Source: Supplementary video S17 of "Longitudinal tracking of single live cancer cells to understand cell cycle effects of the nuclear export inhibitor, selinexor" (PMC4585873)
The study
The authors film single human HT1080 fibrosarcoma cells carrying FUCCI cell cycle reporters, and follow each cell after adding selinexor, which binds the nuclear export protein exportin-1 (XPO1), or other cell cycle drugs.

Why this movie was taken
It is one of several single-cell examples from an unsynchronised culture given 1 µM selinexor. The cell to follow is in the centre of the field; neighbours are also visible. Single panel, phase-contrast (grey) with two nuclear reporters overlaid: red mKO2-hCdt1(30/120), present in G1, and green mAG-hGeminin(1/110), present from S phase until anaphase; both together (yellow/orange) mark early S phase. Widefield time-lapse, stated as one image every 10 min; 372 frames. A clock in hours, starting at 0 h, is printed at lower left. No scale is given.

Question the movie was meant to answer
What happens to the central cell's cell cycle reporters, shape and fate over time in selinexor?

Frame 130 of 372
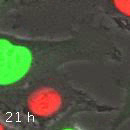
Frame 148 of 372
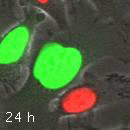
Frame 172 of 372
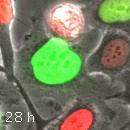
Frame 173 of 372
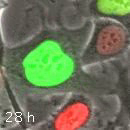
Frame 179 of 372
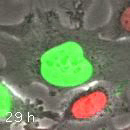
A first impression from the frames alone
A neighbour loses geminin reporter and gains Cdt1 reporter without visible mitosis. The frame-by-frame notes record this nucleus dropping to about a quarter of its geminin signal while its Cdt1 signal rises, with no rounding or division. At 28 h it is a dim Cdt1-dominant nucleus with large, distinct nucleoli. Normal FUCCI order allows geminin loss only through APC/C, usually at anaphase. I infer APC/C-Cdh1 reactivation from S/G2, which would leave a G1-like cell with partly or fully replicated DNA. If real, cells counted as G1 in selinexor would include tetraploid S/G2 escapees, and this would be an alternative fate to the central cell's long arrest and death. The main doubt is identity, because several double-positive nuclei are nearby and could be confused with it.

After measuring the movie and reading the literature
Two drugged cells turn back without dividing
The nucleus first pointed out was two different cells, but another neighbour here and one cell in a second selinexor movie do lose the S-phase marker and turn fully towards the G1 marker without visibly dividing, a step the paper describes for another drug and appears to plot once, without comment, for selinexor.

FUCCI colours normally run one way: red in G1, yellow in early S, green until anaphase. A yellow nucleus that turns red without dividing has stepped back. The first reader saw this in a dim neighbour with large nucleoli and inferred escape from S/G2 to a tetraploid G1.

What fails first. The dim nucleus enters from the right at frames 166-167 already red (green fraction 0.16), while the yellow-green nucleus it was confused with is still in view and turning greener. Tetraploidy, APC/C-Cdh1 and drug dependence cannot be tested: no DNA label was imaged, and the inactive-drug movie has 2 tracks.

What stands. A different neighbour, on the left, goes from green fraction 0.59 to 0.24 between frames 159 and 169. Red rises from 70 to at least 164 while green falls from 101 (peak 130) to 51, in a flat nucleus. The colours move oppositely and a yellow neighbour does the reverse in the same frames, so focus, bleaching and scaling are poor explanations. A tracker run on all six movies recovers the paper's own reversal in PD0332991 (S3). Across 4 selinexor movies it flags 8 of 80 geminin-positive fragments; 2 hold as full switches (here and S16, 0.62 to 0.07), 1 as partial (S17, 0.79 to 0.50, weak signal), 5 are rejected. S15 has none. Forward tracks are commoner (10). A real division in S16 is plainly visible as rounding, two bodies and abrupt green loss, unlike these.

Both full cases were yellow when first seen. They support return from a probable early-S state, not escape from G2. The paper says 98% of S/G2-treated cells enter mitosis.

In the paper, reversal is described for PD0332991. For selinexor the text does not mention it, but Fig 5c draws one early-S cell that dies in G1 without dividing, so the endpoint appears to be plotted already, without comment. Fig 4 and Fig S1 do not show it. Elsewhere, etoposide-treated NMuMG cells do this with 4C DNA measured (PMC3277280), and damaged RPE1 cells collapse from G2 through p53 and p21 (PMC12316910).

What is left as new is modest: time-resolved traces of 2 selinexor cells, and a caution that start-and-end colour plots hide round trips. Uncropped tracking with a DNA label would give the frequency.

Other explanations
1. Identity error. True for the named nucleus (about 0.95; two nuclei in one frame). For the left cell about 0.1: gradual colour change, one automatic track to 169. For the S16 cell about 0.1: another red nucleus overlaps it at 128-131, but the fraction had already fallen to 0.19 by 126.
2. Missed or off-crop division. Within 159-169 no rounding at 10-min sampling; a division in S16 is plainly visible by the same view. About 0.05.
3. Slippage or late mitotic exit before entering view (the paper says arrested mitotic cells gain red). Against: flat nucleus while still green, loss over an hour or more. About 0.08.
4. Focus, bleaching, display scaling. Red rises while green falls, and the yellow neighbour does the reverse. Under 0.05 for the two full cases; about 0.3 for the weak S17 case, where total signal also falls.
5. Early death. Fig 4d shows both reporters rising late; the S16 cell is intact and red at 143. About 0.1.
6. Fluctuation in a stalled early-S cell rather than committed reversal. About 0.25: the left cell leaves view by 173, and the S16 cell is followed red for only about 2 h.

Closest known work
PMC4585873 (source, opened): nearest. Same cells and reporters; reversal described for PD0332991 and apparently plotted once for selinexor (Fig 5c). Left as new: time-resolved traces of 2 selinexor cells.
PMC3277280 (opened): NMuMG Fucci2 in etoposide, yellowish-green to red without division, no envelope breakdown or condensation, with 4C DNA measured; Cdk4 inhibitor also gives endoreplication. Different cells and drugs; DNA was measured there, not here.
PMC12316910 (opened): RPE1 FUCCI, high DNA damage, G2 collapses to tetraploid G1 without mitosis, p53- and p21-dependent. Different trigger, and starts from G2.
PMC5418196 (opened): p21 and APC/C-Cdh1 exit from G2 after damage; mechanism lead.
PMC4941336 (not opened): selinexor in sarcoma.
Searches in checks returned no paper on FUCCI reversal under XPO1 inhibition.

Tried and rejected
First reader's nucleus: rejected, two cells. Five of 8 flagged selinexor tracks rejected: main 271-286 and 365-372 (overlap with red nuclei or dead green cell); S16 73-113, which I earlier called a cell breaking up but on review is a rounding and dividing cell, now used as the mitosis comparison; S17 243-256 (dead green debris near red cells at the lower left edge); S15 8-15 (rounded green cell over a red one). S17 150-162 has an edge gap at 160, so only 162-175 is counted, and as partial: it stops at 0.50 with red rising only from 16 to about 26-31. S/G2-to-tetraploid escape: not supported by any full case. S10 as negative control: uninformative. Registration in a check failed on a library argument; a check used a corrected version. Tracker fragments cells, so the counts are not rates.

